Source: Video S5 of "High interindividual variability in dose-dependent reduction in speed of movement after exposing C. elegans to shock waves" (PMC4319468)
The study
The authors expose wild-type (N2) young adult C. elegans, about 900–1000 µm long, in liquid in wells of a 96-well plate to pulses from a therapeutic shock wave device (2 bar, 5 Hz), as a model for blast-related mild traumatic brain injury. They vary pulse number, waiting time, exposure medium and growth medium, and measure locomotion.

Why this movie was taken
It is an example from the dose series. These worms received 500 shock waves, the highest dose, and had no waiting period before transfer by filter membrane to an agar plate seeded with OP50 bacteria. A separate movie shows worms given zero shock waves. This is a single-panel greyscale view through a dissecting microscope, with no fluorescent marker. The methods state one-minute recordings at 15 frames per second and a field of about 10.7 × 8.0 mm; no clock or scale bar is visible in the supplied frames, and the file's playback timing is uncertain.

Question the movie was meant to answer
How do individual worms move, if at all, on agar directly after 500 shock waves, and how similar are they to one another?

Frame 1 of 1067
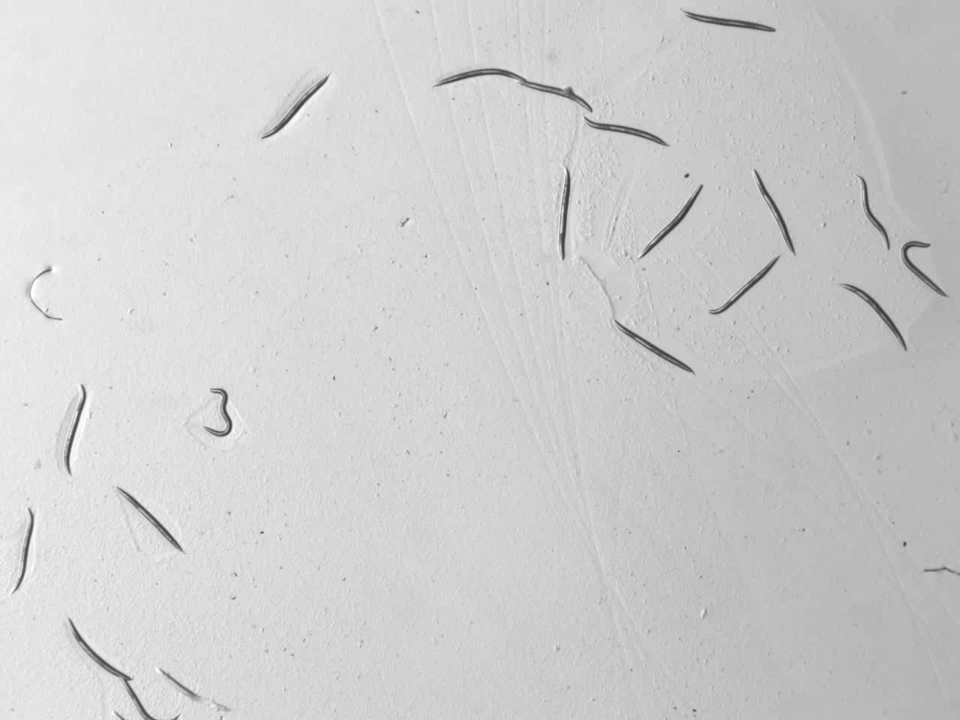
Each adult worm crawls by passing a bend along its body. Cholinergic motor neurons in the nerve cord contract body-wall muscle on one side while GABAergic neurons relax the opposite side, and stretch feedback and gap junctions help carry the bend along. Muscle pulls against a pressurised, elastic cuticle, and command interneurons choose forward or backward travel. On agar, a healthy adult normally holds an S-shaped posture and leaves a wavy track. The experiment asks how much of this system still works straight after 500 shock waves, which could disturb neurons, synapses, muscle or the body wall itself.

Most of these worms lack the crawling posture: about a dozen or more lie nearly straight or in one shallow arc, as expected if the alternating dorsal-ventral contraction is absent or weak. The group is not uniform, because one worm in the close-up holds deep, opposing bends and another, among the cluster on the far side, is hooked at one end, so at least these two probably retain muscle tone. Faint outlines beside several bodies suggest small sideways shifts, though fluid left by the transfer could also make them. One frame cannot separate paralysis, a pause or death, and posture alone does not show that shock waves are the cause.

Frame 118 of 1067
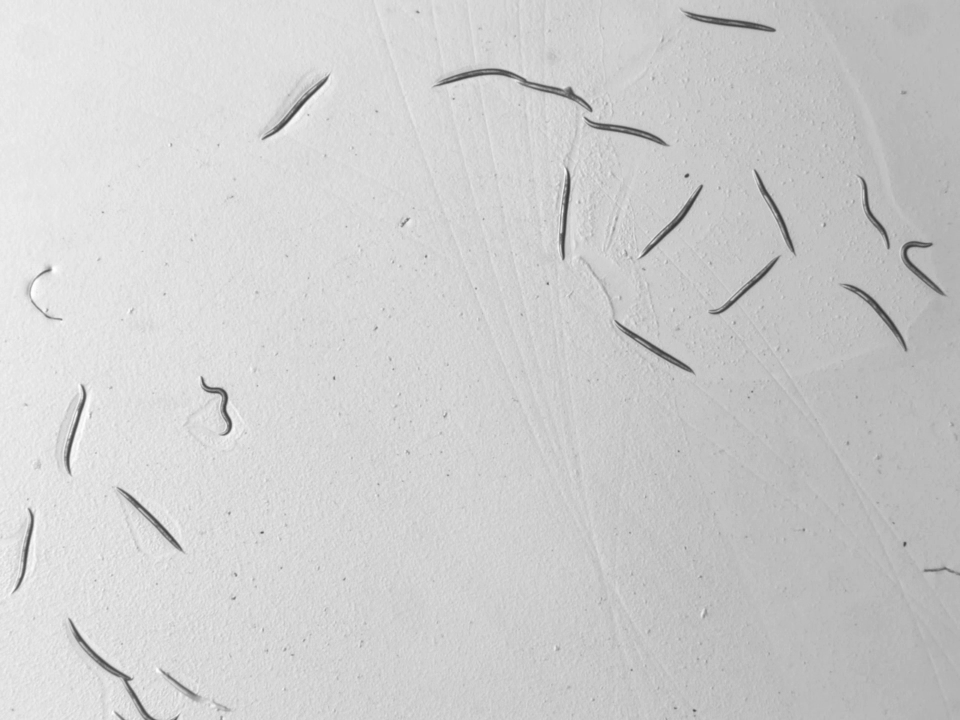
The bent worm is crawling, so its motor circuit still coordinates opposing muscles after 500 shock waves. One end advances out of the original posture and makes a new bend, while the other end is drawn in along the curve the body already occupied. The middle bends stay almost fixed on the agar as the body slides through them, so the bending wave is passing toward the rear with little slip. The worm gains roughly a fifth of a body length, slow for a healthy adult if the nominal frame rate holds. Head and tail cannot be told apart here, so this could be forward or backward travel.

The hooked worm slides very slightly along its length: its long arm draws in by about two hundredths of a body length and its short arm extends, probably a weak form of the same movement. One nearly straight worm, lying apart on the near side of the transfer scratches, flicks one tip briefly late in the interval. The others show no clear change, which makes a momentary pause less likely but still does not separate paralysis from death. The outlines beside them do not change, so they record no ongoing movement.

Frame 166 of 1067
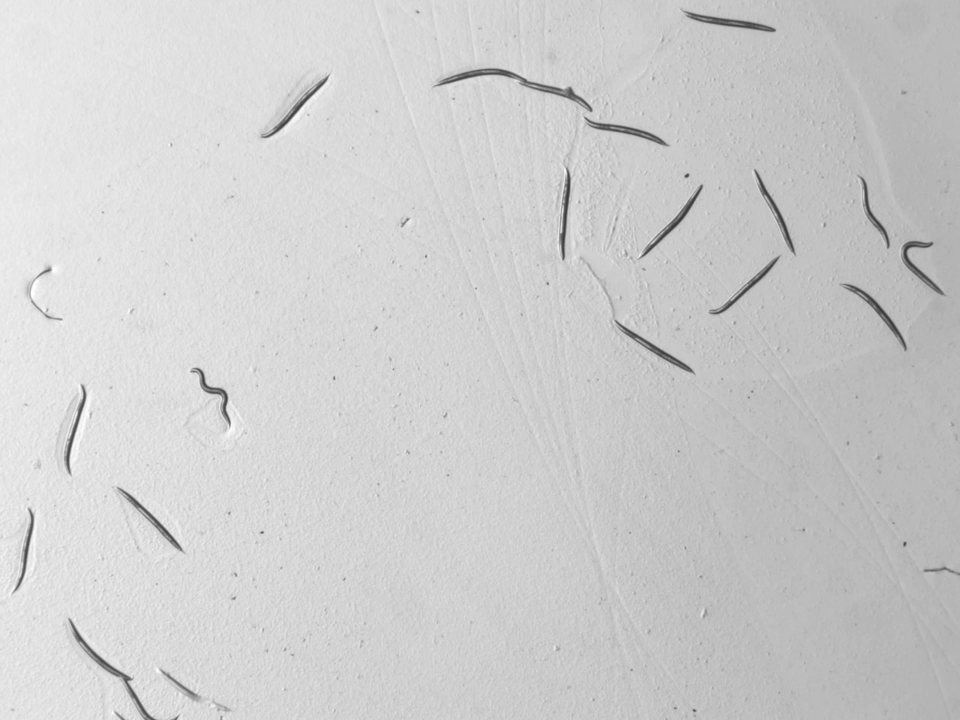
The bent worm keeps crawling in the same direction, so its motor circuit sustains a propagating rhythm rather than a single twitch. The leading end emerges farther from the starting spot and then turns sharply into a new bend, while the trailing end is drawn around its old hook and straightens. It advances about one-sixth of a body length, slightly faster per frame than before. Each new bend at the front is probably passed rearward by stretch-sensitive motor neurons; travel direction relative to the head remains unresolved.

One apparently immobile, nearly straight worm, lying apart on the near side of the transfer scratches, also shows activity: one tip flexes slightly, relaxes and flexes again while its body stays put. If that tip is the head, separately controlled head muscles may still be active without a wave reaching the body. This worm is therefore probably alive, with weakened rather than absent movement. The remaining worms, including the hooked one, show no clear change.

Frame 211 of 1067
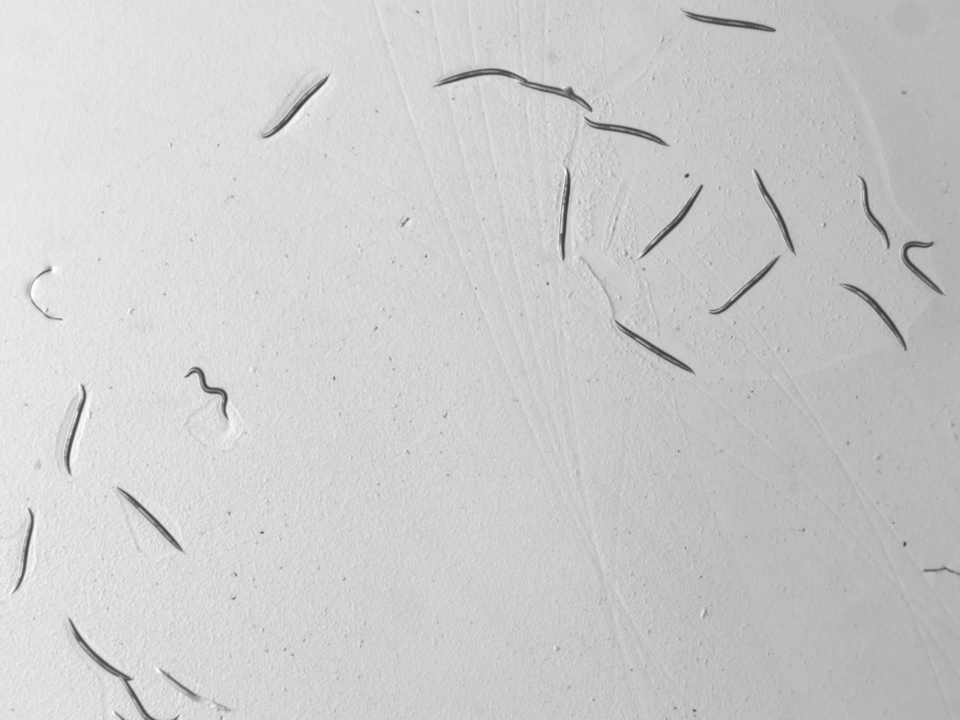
The crawling worm slows almost to a stop yet keeps its bends, so its body-wall muscles hold tone when forward progress falters. During roughly the first half of the interval its leading tip slides around the newest bend and the tail-side end follows the body out of its old hook, together gaining about a tenth of a body length. After that the tip hardly advances. Command interneurons may be briefly reducing their drive to the motor neurons, as in ordinary pauses, or the shocked circuit may sustain the rhythm only intermittently; the movie cannot separate these. Because this worm stays curved while nearly stationary, a simple pause poorly explains the straight worms.

The isolated worm's flexing tip straightens, stays so for a while, then curls again, supporting repeated local muscle activity that still fails to spread along the body. The others do not visibly move, which fits paralysis or death equally well.

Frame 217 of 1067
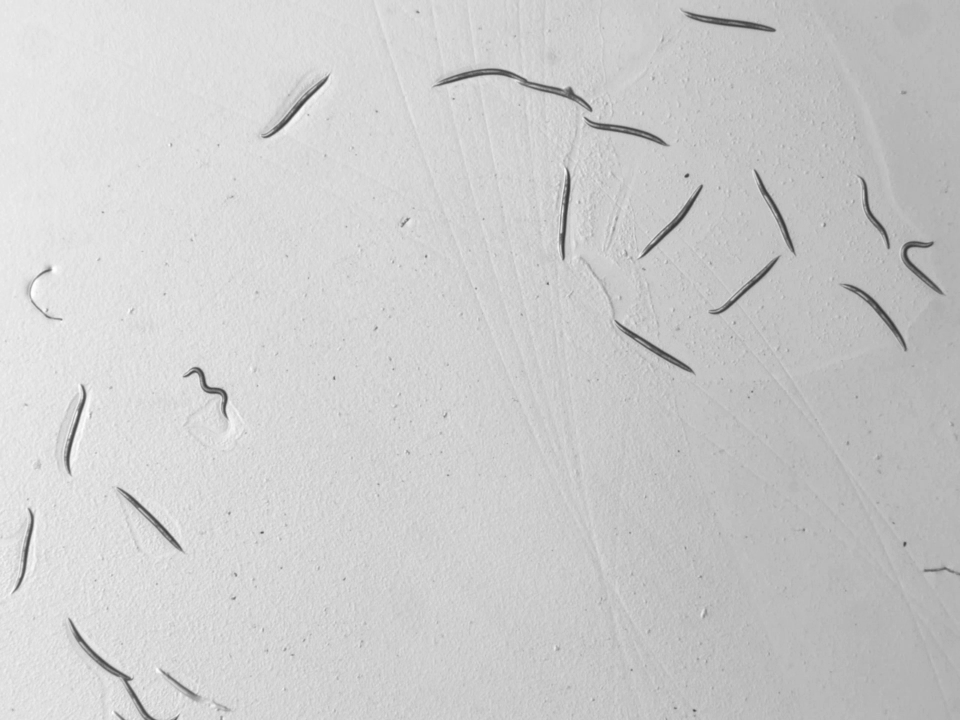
The crawling worm stays in its near-pause: it keeps its opposing bends, so its body-wall muscles hold their tone, while its leading tip edges outward by only a few hundredths of a body length. The middle bends and trailing end hardly shift, so this may be a slight flexion of the tip or the very start of renewed crawling. The interval is too short to tell whether the motor rhythm is restarting.

The other worms do not visibly change posture or place, including the hooked worm and its neighbours in the cluster, and the isolated worm shows no clear new flex of its tip. At the nominal frame rate, six frames last about 0.4 s, less than a typical crawling bend cycle, so this stillness adds almost nothing to the case for paralysis or death. Their immobility over the much longer earlier intervals remains the stronger evidence.

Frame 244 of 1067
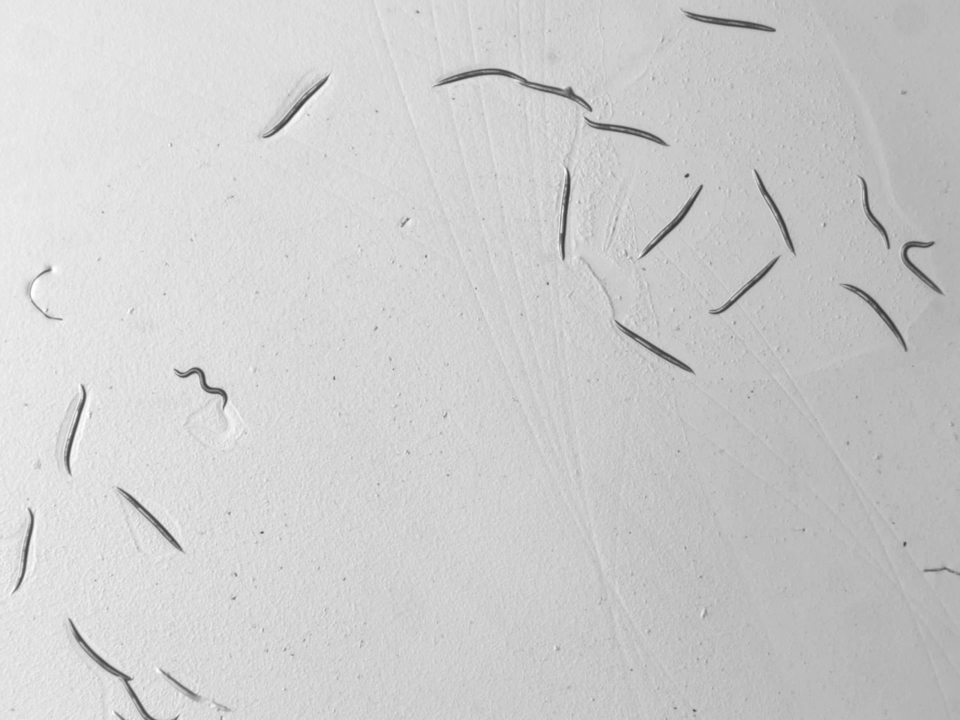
The crawling worm comes out of its near-pause and resumes travel in the same direction, so the small tip movement noted last time was probably the start of renewed crawling. Its leading end advances fairly steadily by about an eighth of a body length, first extending out of the newest bend and then curving the opposite way. The trailing end is drawn forward by a similar distance, so the whole body is progressing. This shift in curvature at the front fits body-wall muscle on opposite sides still taking turns to contract. The restart without a reversal suggests that drive to the motor circuit dipped and recovered; whether that was an ordinary pause or an after-effect of the shocks remains open. Progress is still slow for a healthy adult at the nominal frame rate.

The isolated worm holds its tip curled throughout, so the muscle there can sustain a contraction as well as twitch. The other worms, including the hooked one, show no clear change of posture. Recovery of sustained, faster crawling is thus still confined to one visible animal.

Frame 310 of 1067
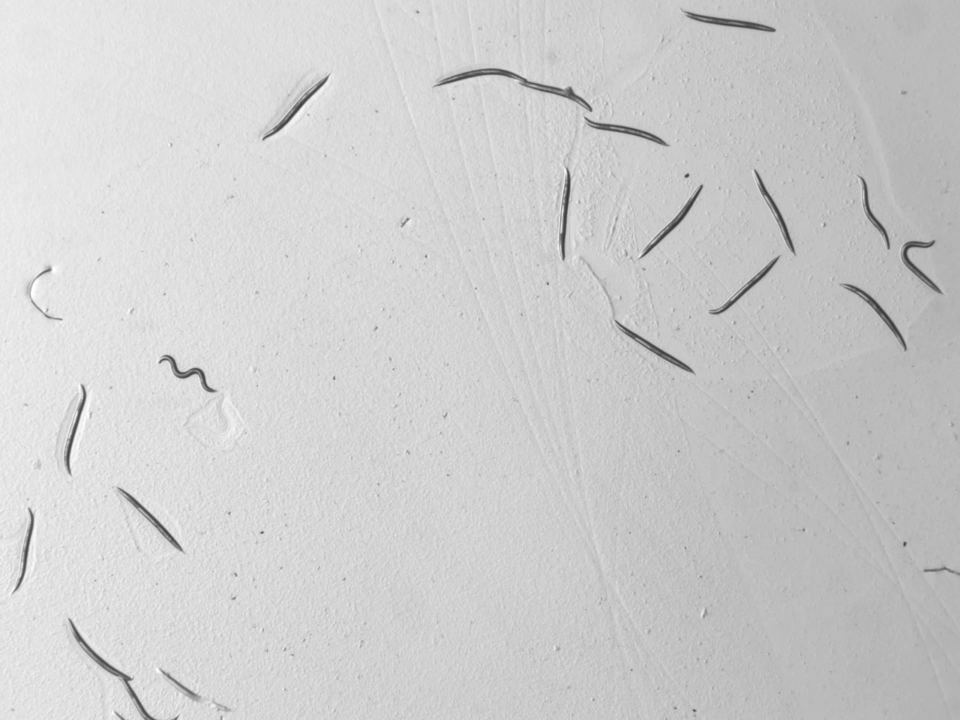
The crawling worm now sustains its rhythm without another pause, advancing nearly a third of a body length in the same direction. Its leading tip first swings to one side, then hooks to the other, adding a new bend, while the middle bends stay almost where they were on the agar and the trailing end follows through them. Its motor neurons are therefore still coordinating opposite muscles along the body. The worm has also cleared the outline left at its starting place, so thrust comes from its own bending against the agar. It remains slow for a healthy adult at the nominal frame rate.

The isolated worm's previously curled tip straightens about midway and stays straighter, while its body does not move. This adds to the evidence for local muscle activity without a propagating wave.

The hooked worm is not static. The tip of its short arm has been turning gradually away from the long arm since the start and now forms a shallow bend opposite to the main hook, while the long arm draws in slightly. Muscle on opposite sides is therefore active at different points along this worm too, only far more slowly. Most of the others hold their postures, so responses still differ sharply between individuals.

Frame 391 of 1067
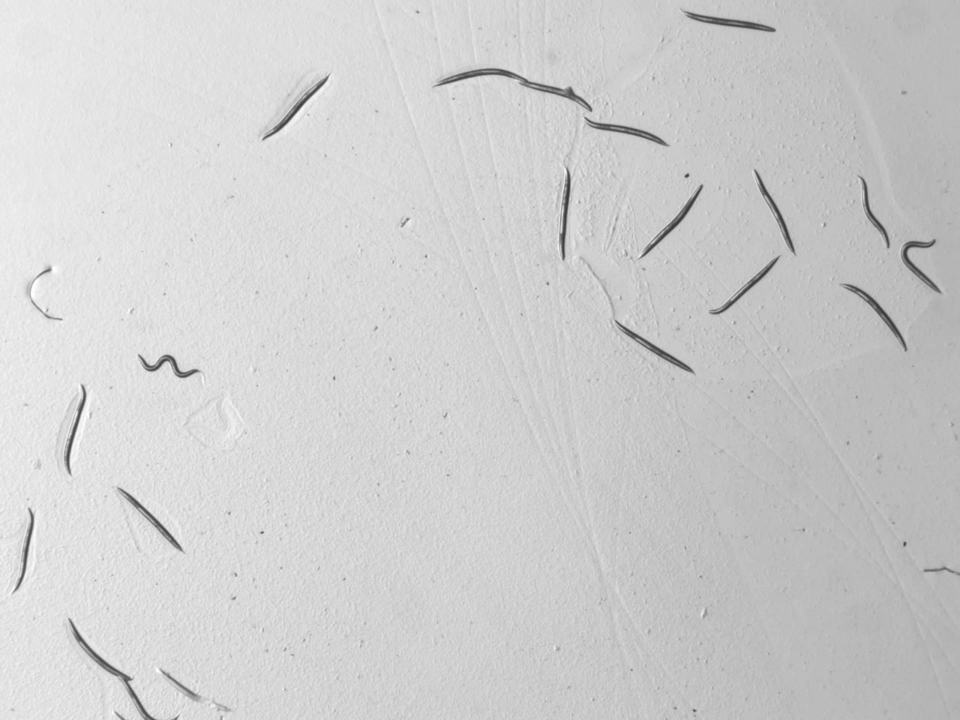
The crawling worm keeps its bending rhythm going without a pause or reversal, gaining roughly a third of a body length, about the same pace as before. Its leading tip first curls tighter, then slides out of that hook and swings the opposite way, so muscle on the two sides is still taking turns at the front. The bends behind barely shift on the agar while the trailing end follows through them, leaving a fine curved groove like the track of low-slip crawling.

Earlier notes treated its slowness as possible impairment, but well-fed worms also slow on bacteria through dopamine-dependent mechanosensation [PMC2836364]. The plate carries OP50, so speed alone cannot show shock damage, although whether this worm is on the lawn is unclear.

The isolated worm makes two brief, partial flexes of its tip in the first half, each released within about a second at the nominal frame rate, so its local activity continues between the longer curls. The hooked worm's short-arm tip turns a little farther away from the long arm. Most of the others hold their postures.

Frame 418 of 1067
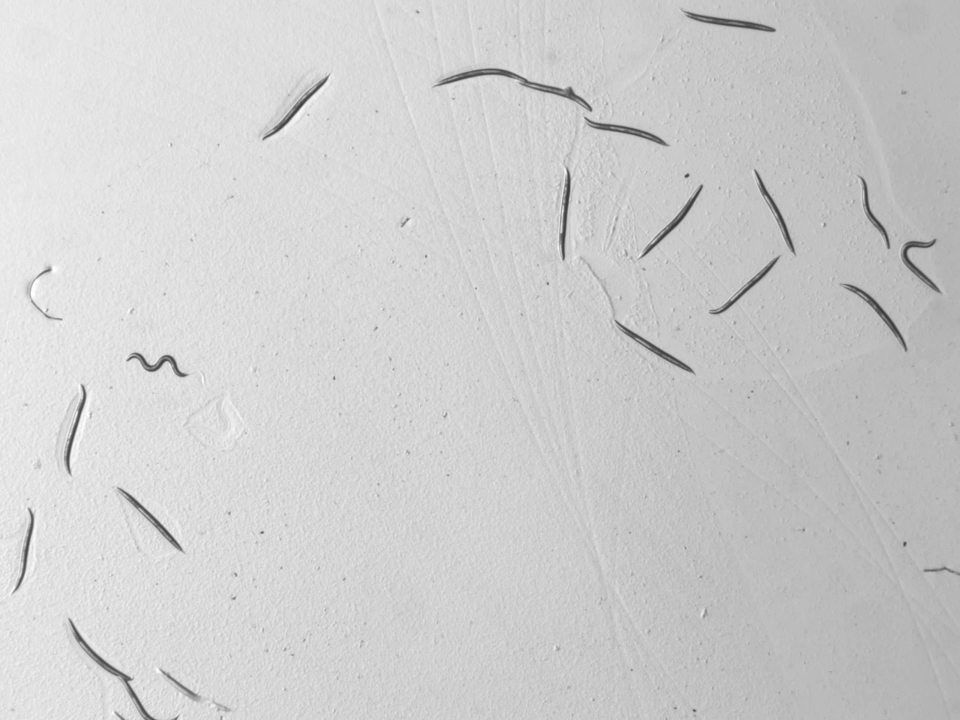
The crawling worm completes another half-bend, so its motor circuit is still alternating contraction between the two sides. Its leading tip extends to one side over the first half of the interval, then turns down the other way, turning what was a simple front end into a full new crest. The older bends stay fixed on the agar while the trailing end slides through them and lengthens the groove. It gains roughly one-sixth of a body length, somewhat faster per frame than before, which argues against progressive failure of the rhythm.

Earlier notes left head and tail unresolved. This worm has now travelled several bends without reversing, spontaneous reversals are usually short, and its trailing end tapers to a finer point than its leading end, as a tail does. It is therefore probably moving forward, head first.

The isolated worm gives one short, partial flex of its tip and releases it. The hooked worm and the others hold their postures, and their stillness adds little over such a short interval.

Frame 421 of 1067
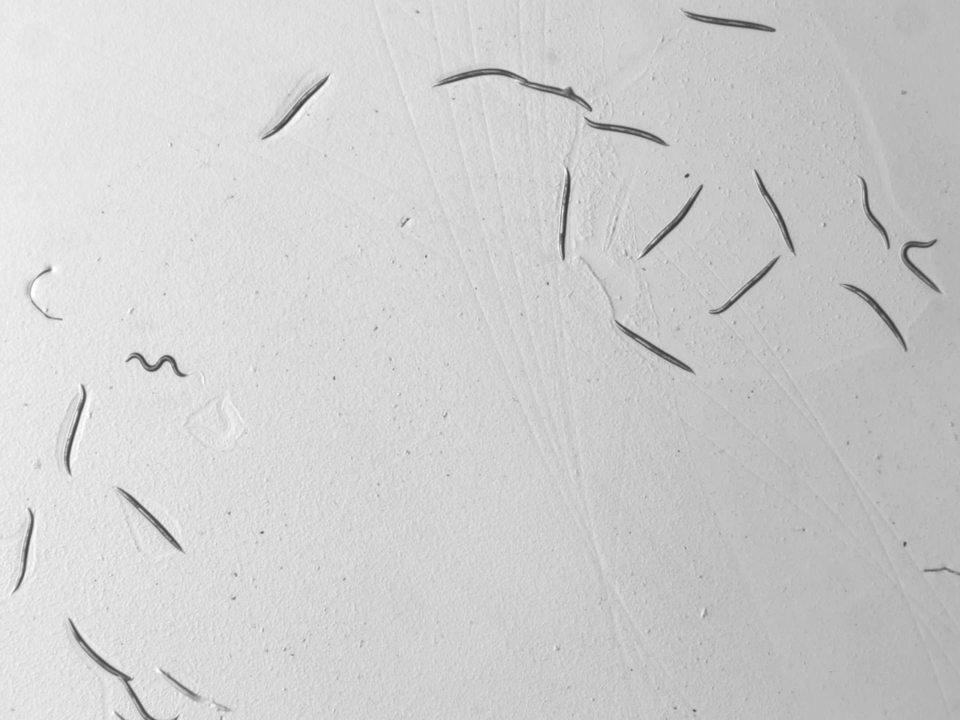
The crawling worm continues the same forward-type stroke, with its leading tip and trailing end each slipping ahead by only about two hundredths of a body length. The shape is almost unchanged: the body still holds several alternating bends at once, so muscle on opposite sides is contracting at different points along its length. No new bend forms and none is lost, and the trailing end keeps following the groove. At the nominal frame rate this interval lasts about 0.2 s, a small part of a bend cycle, so the small gain fits ongoing crawling and does not indicate another pause.

The hooked worm, the isolated worm and the others show no change of posture or place. Even a healthy worm could look still for this long, so this adds nothing to the question of paralysis or death.

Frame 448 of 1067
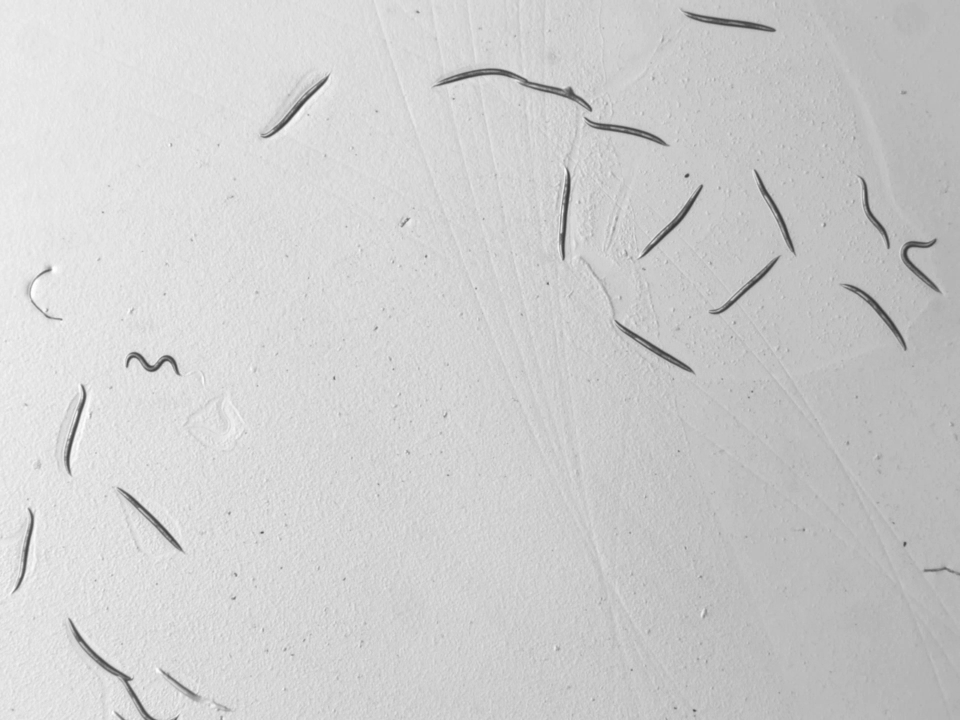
The isolated worm flexes its tip again, so muscle at that end is still being activated intermittently rather than having shut down after its earlier straightening. The tip curls early in the interval, opens partway around the middle, then curls again into a deeper hook that it holds to the end. The rest of the body neither bends nor moves. The repeated curling makes passive settling in drying fluid unlikely. Its motor circuit may generate local contraction without passing it along the body, though failure could lie in neurons, synapses or muscle.

The crawling worm keeps its rhythm but slows to perhaps half its recent pace, gaining roughly one-fifteenth of a body length. Its leading end turns farther into the newest bend while the trailing end follows through the older ones. This fits forward drive dipping without loss of muscle tone or a reversal.

The hooked worm and the remaining animals show no clear movement over this interval, which is too short to separate paralysis from death.

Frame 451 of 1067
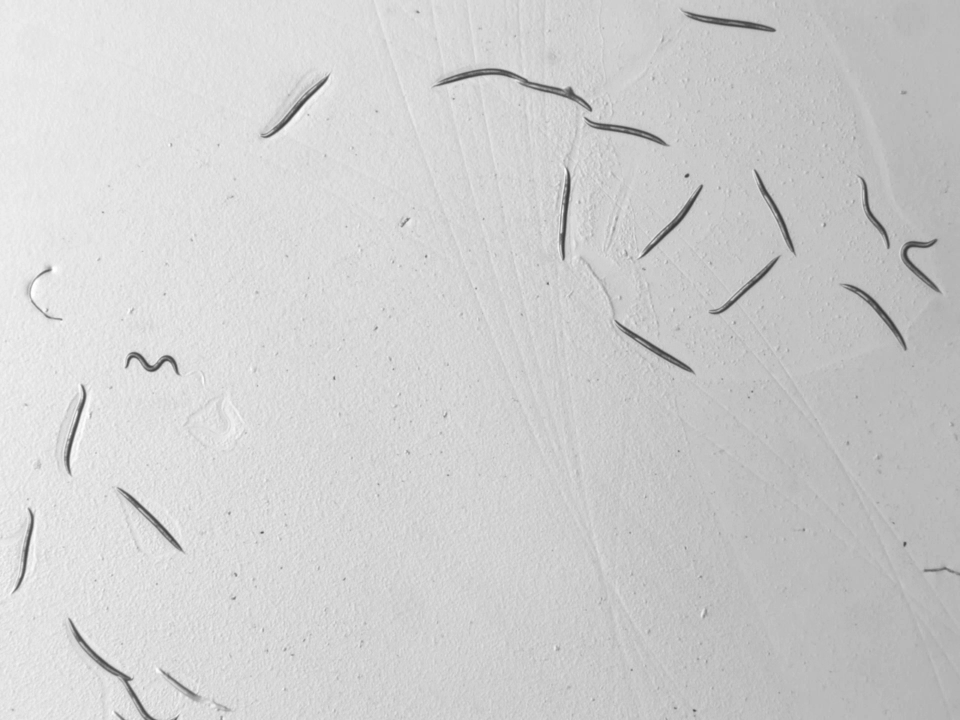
The crawling worm stays in its slow phase, keeping all its alternating bends while its leading tip and trailing end slip ahead by about a hundredth of a body length. Its body-wall muscles therefore remain active on opposite sides, but roughly 0.2 s at the nominal frame rate is too short to show whether forward drive is dipping further or recovering.

The isolated worm's tip stays curled, with no spread of bending into the body. The hooked worm keeps its deep bend and the shallow opposite bend it has built at its short arm. A fixed contracture or simple adhesion to the wet agar would not explain how that second bend arose, so its posture probably reflects active muscle. Its cluster neighbours, including one with two shallow opposing curves, do not change. Stillness this brief does not help separate paralysis from death.

